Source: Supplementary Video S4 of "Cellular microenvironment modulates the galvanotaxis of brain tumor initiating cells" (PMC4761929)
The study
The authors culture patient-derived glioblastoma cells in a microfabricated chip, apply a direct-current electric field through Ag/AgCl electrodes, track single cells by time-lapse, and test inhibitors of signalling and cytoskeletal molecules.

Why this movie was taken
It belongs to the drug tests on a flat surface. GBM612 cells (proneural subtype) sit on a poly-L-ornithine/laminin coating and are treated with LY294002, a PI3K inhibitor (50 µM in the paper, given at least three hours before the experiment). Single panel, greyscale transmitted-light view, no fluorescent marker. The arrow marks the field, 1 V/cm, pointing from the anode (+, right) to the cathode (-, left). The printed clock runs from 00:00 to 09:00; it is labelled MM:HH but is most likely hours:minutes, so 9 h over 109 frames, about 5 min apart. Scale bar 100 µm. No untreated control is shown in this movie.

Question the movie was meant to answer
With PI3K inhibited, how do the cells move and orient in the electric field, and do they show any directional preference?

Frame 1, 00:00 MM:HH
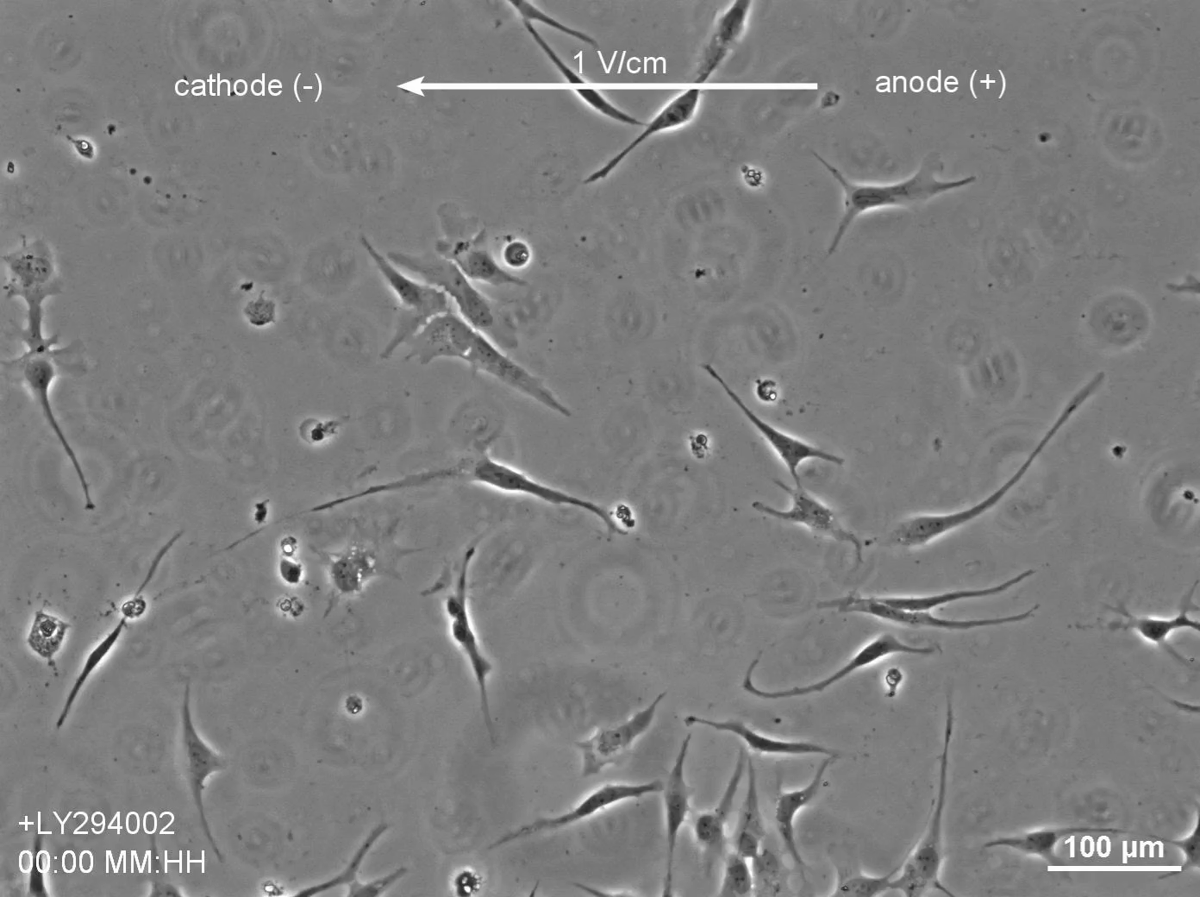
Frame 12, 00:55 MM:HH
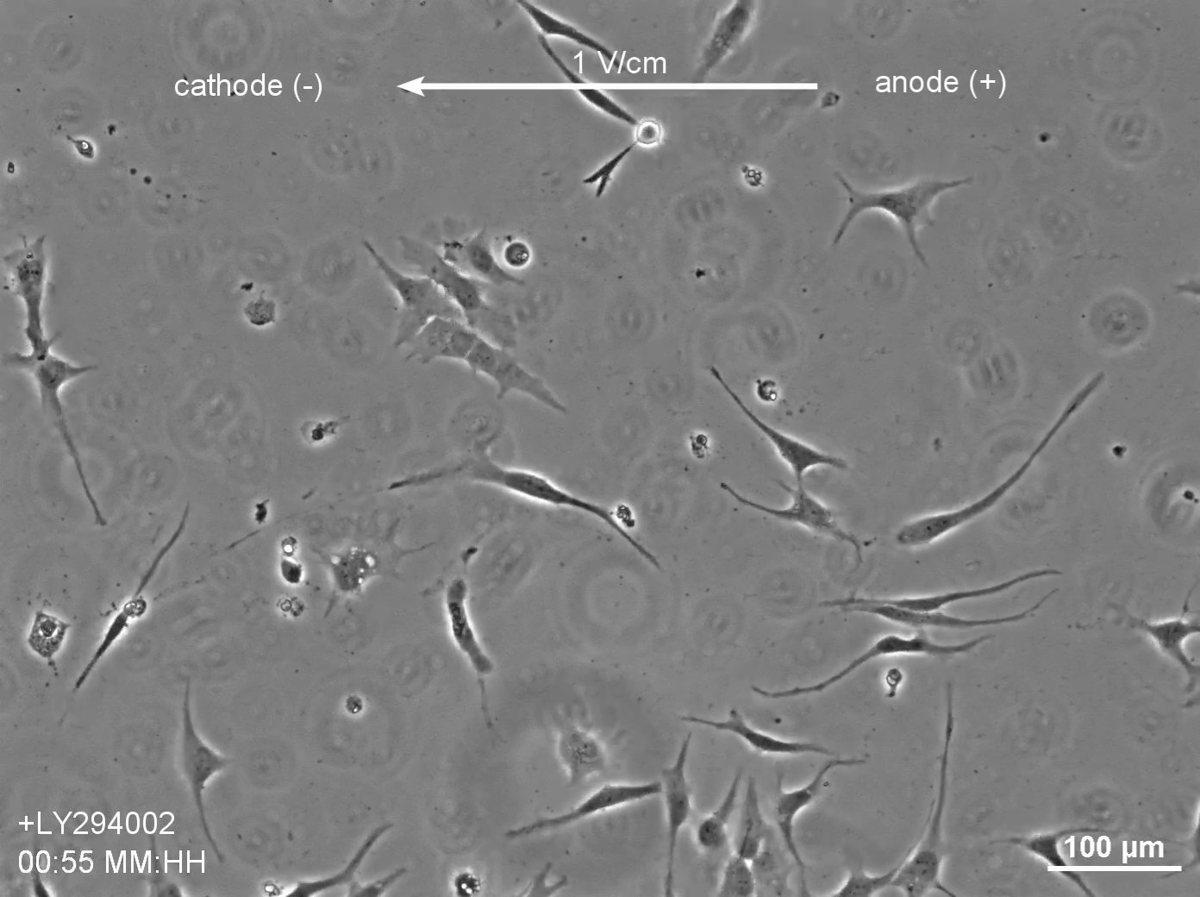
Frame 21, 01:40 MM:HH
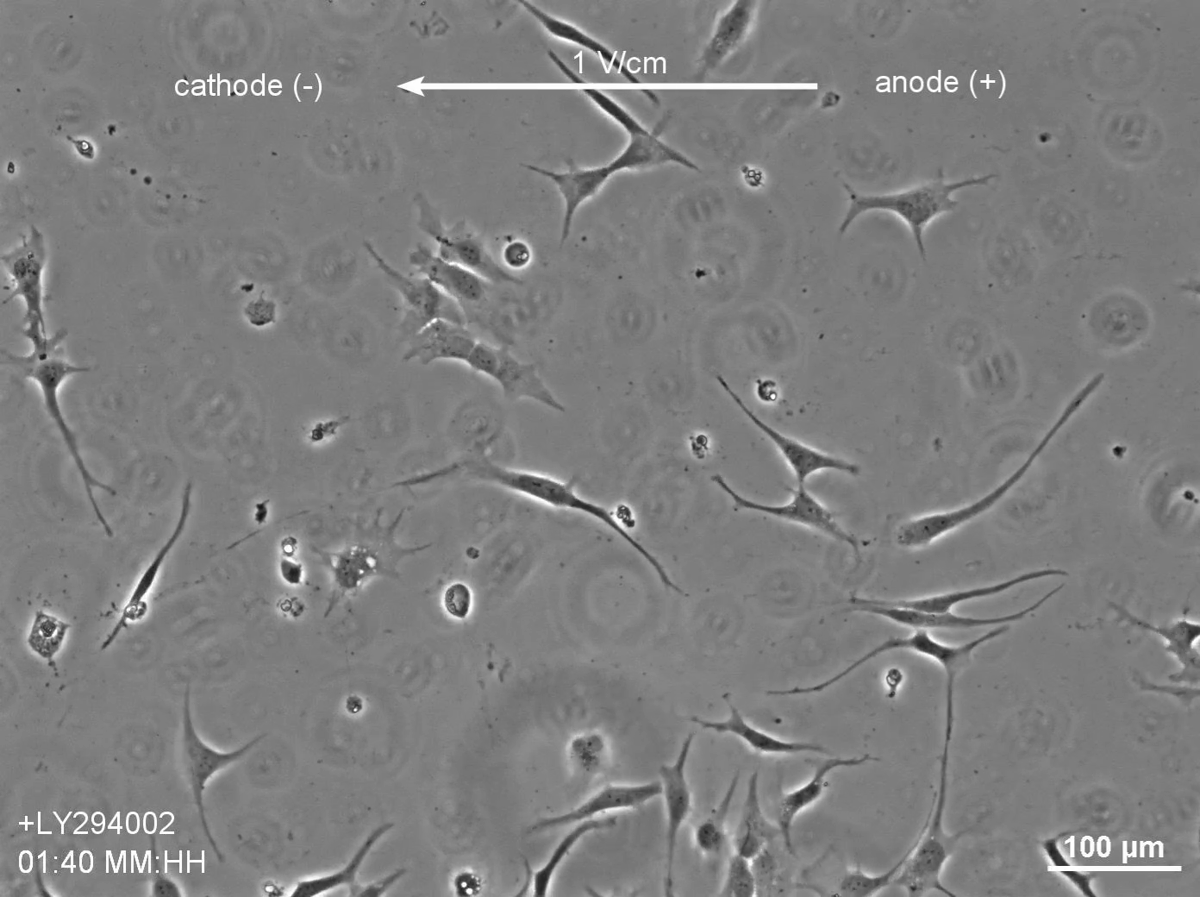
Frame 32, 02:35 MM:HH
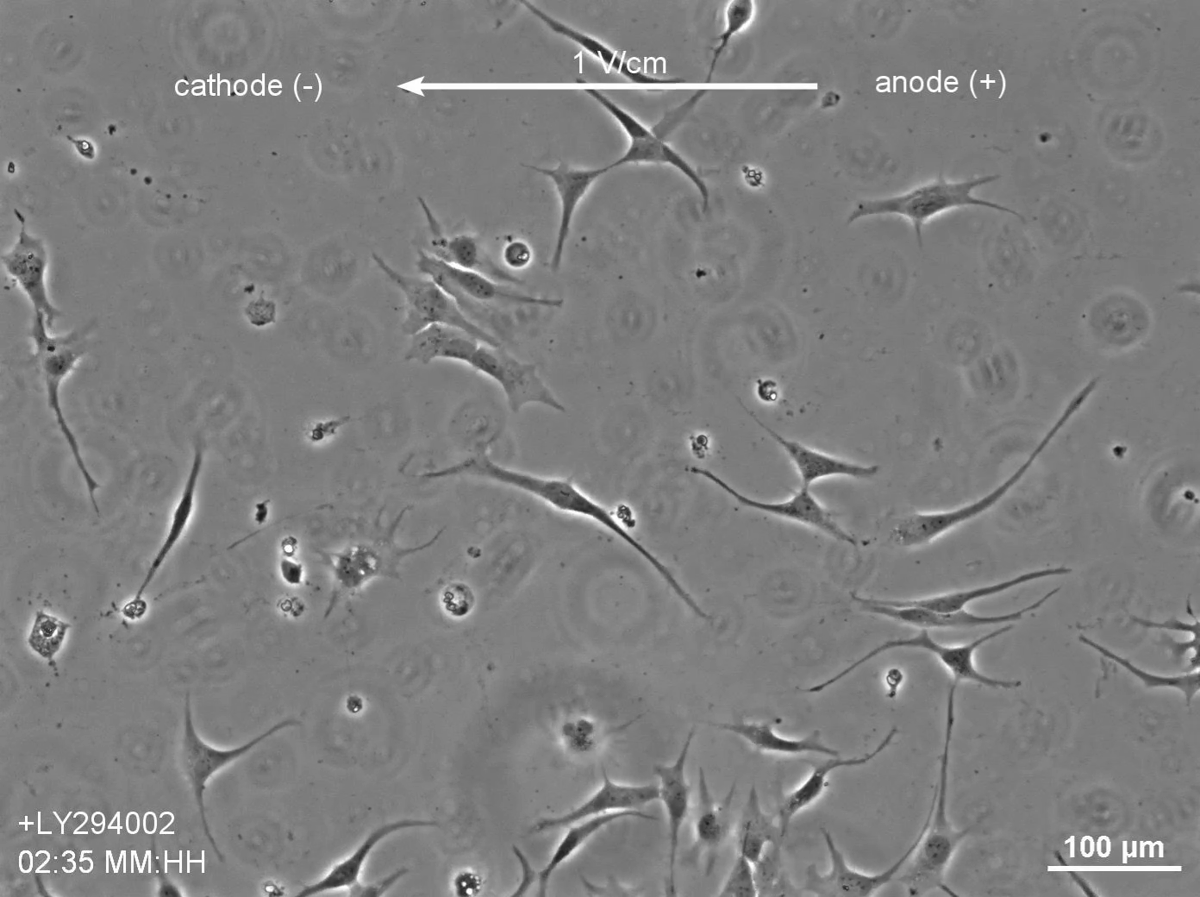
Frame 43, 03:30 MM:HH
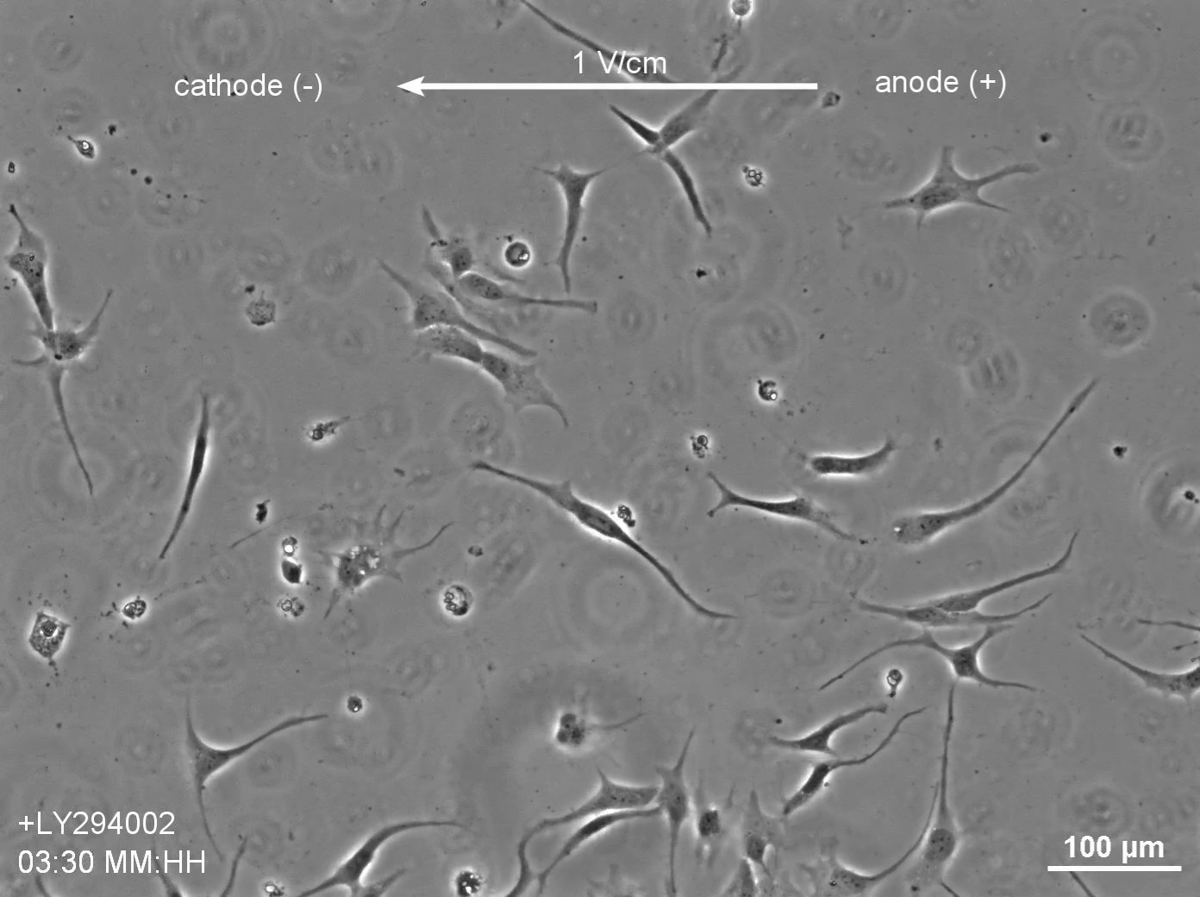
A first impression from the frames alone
A mitotic cell is displaced several tens of micrometres toward its one retained process before dividing. Seen: after rounding by about 00:15-00:30, the sphere keeps a single adherent process that forks by 00:45. Mostly between 00:45 and 01:15 the body shifts roughly 40-60 µm (my estimate) toward that process, which is toward the cathode and across the field. It then divides there, while nearby debris stays put. Known: rounded cells usually stay near their place on retraction fibres, although some elongated cells keep processes through mitosis. Inference: the retained process was reeled in while anchored and pulled the mitotic body with it, so the division site was set by the old process and ran against the anodal bias. A still-adhesive, branching process in M phase is also unexpected.

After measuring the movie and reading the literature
Rounded glioblastoma cell jumps along process, then divides
In 1 of 11 tracked divisions, a glioblastoma cell already rounded up for division travelled about 55 micrometres in half an hour along its one remaining anchored arm and divided there, as in the "jump and divide" behaviour known from human fetal brain stem cells; what pulled it was not tested.

What cannot be tested comes first: nothing in this movie identifies the force, the cell's identity, or an effect of drug or field. The claim is about one cell, 1 of 11 tracked divisions.

A spindle-shaped GBM612 cell near the top of the LY294002 movie rounds up in its first half hour, loses its upper-right process and keeps the lower-left one. The sphere barely moves for about ten minutes. It then accelerates along the remaining process, with five-minute steps of 4, 5, 8.5, 17 and 16 um, 55 um in all or three body diameters. One frame after it slows there are two daughters (75 min), which spread and live. Neighbouring debris moves less than 0.4 um.

The process stays active. Its tip retreats about 9 um while a second prong appears at 35-40 min, then re-advances as the body approaches; the second prong's tip stays within about 2 px for 20 min. Distances to the body shrink from 72 and 78 um to 43 um before both prongs collapse. After division one daughter shows two stubs about 4 and 1 um from the former tips and extends arms there.

This supports 'reeled in while anchored' as geometry. A second cell in the movie is instructive: its retained tail tip came in by about 47 um and its body moved only 6.5 um, away from the tail. One tip held and the body moved; the other let go and the tail moved. That is consistent with a shortening tether, but is one cell each. Elastic recoil, or release from the neighbour that touched it until frame 12, may have contributed.

The other ten divisions (two here, five untreated, three with U0126) moved 0-14 um, although processes persist through mitosis in several. Apparent cases in the fetal progenitor movie were debris.

The movement meets the printed criteria for mitotic somal translocation, the 'jump and divide' of human outer radial glia (PMC7467727): at least one diameter, at least 20 um/h (here about 95), with rounding, ending in cytokinesis. That paper cites a need for ROCK and myosin II. I recall, but could not open, a 2020 report of the same behaviour in glioblastoma. The source paper excluded mitotic cells from tracking, and the passages and Figures 2-5 examined show no division.

Verdict: a real, well-resolved single case of a known kind. Unusual details are the prong made during mitosis and the reuse of its anchor points. Next test: image GBM612 with chromatin and actin reporters, with and without field and Y-27632, count jumps per division, and cut the process.

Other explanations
1. Passive elastic recoil after the upper-right process detached. For: it is lost about f5-8, just before. Against: the body waits about 10 min, then accelerates over 25 min, unlike simple fast-decaying recoil. Partial contribution 25%.
2. Neighbouring spindle cell as pusher or latch. For: its tip touches the body/process junction until f12 and advances as the body passes; the fastest steps (f12-14) follow separation. Against as driver: the body continues about 30 um along its own process after separation. Driver 5%, latch 25%. Not separable here.
3. Drift, flow or a loose cell: debris moves <0.4 um and the path follows the process. Below 2%.
4. Electrical force on a loosely attached sphere: travel is nearly as much across the field, and the other two S4 spheres move 0-6.5 um. Below 3%. However the untreated maximum, 14 um, also has a cathodal component, so a small contribution is not excluded.
5. Death or blebbing: excluded, two daughters spread and migrate.
6. Mitotic stage: the body was round throughout, but without a DNA marker prometaphase and metaphase cannot be told apart, so the first reader's 'before condensation' refutation cannot be run.
7. 'Ran against the anodal bias' or a PI3K-drug effect: not testable from one event; not claimed.

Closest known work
Nearest opened: PMC7467727 (passages), human outer radial glia 'jump and divide', including dissociated culture. Same: soma moves along the primary process with rounding, then divides; it cites a need for ROCK and myosin II; rapamycin leaves frequency unchanged and shortens the jump. Differs: fetal cells rather than tumour. Left as new, for one cell: a second prong made during mitosis, the process almost wholly consumed, and regrowth at the same two points, in a glioblastoma line with PI3K inhibitor present.
PMC7619237 (passages): 'isomorphic' division, elongated endothelial cells keeping processes and active filopodia in mitosis. Same: active protrusion in M phase. Differs: there rounding is evaded; here the body rounds fully and travels.
PMC5290330 (abstract only): human neuroepithelial cells retract the basal process and both daughters regrow one; radial glia retain it.
From memory, NOT verified: Bhaduri et al. 2020, Cell Stem Cell, mitotic somal translocation in tumour cells from primary glioblastoma; a guessed id (PMC7029801) was not in the open collection. If right, the tumour setting is known too.
Ten searches gave no open paper showing it in a glioblastoma line.

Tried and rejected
Drift, flow and field force. Repeated frames: consecutive differences none zero. A general property of the line: rejected, 1 of 11. fNPC counterpart: S2 detections with up to 41 um displacement are debris, not divisions. Retained process as sufficient cause: rejected by the second S4 cell, whose tail came in instead. Perfectly fixed tip: not so before f9. The first far-tip measurement at f14-15 jumped to the neighbour and was replaced by a check. Early centroid positions in a check were biased by the overlay arrow and replaced by ring fits. One S4 event half out of view at the top edge was not counted.

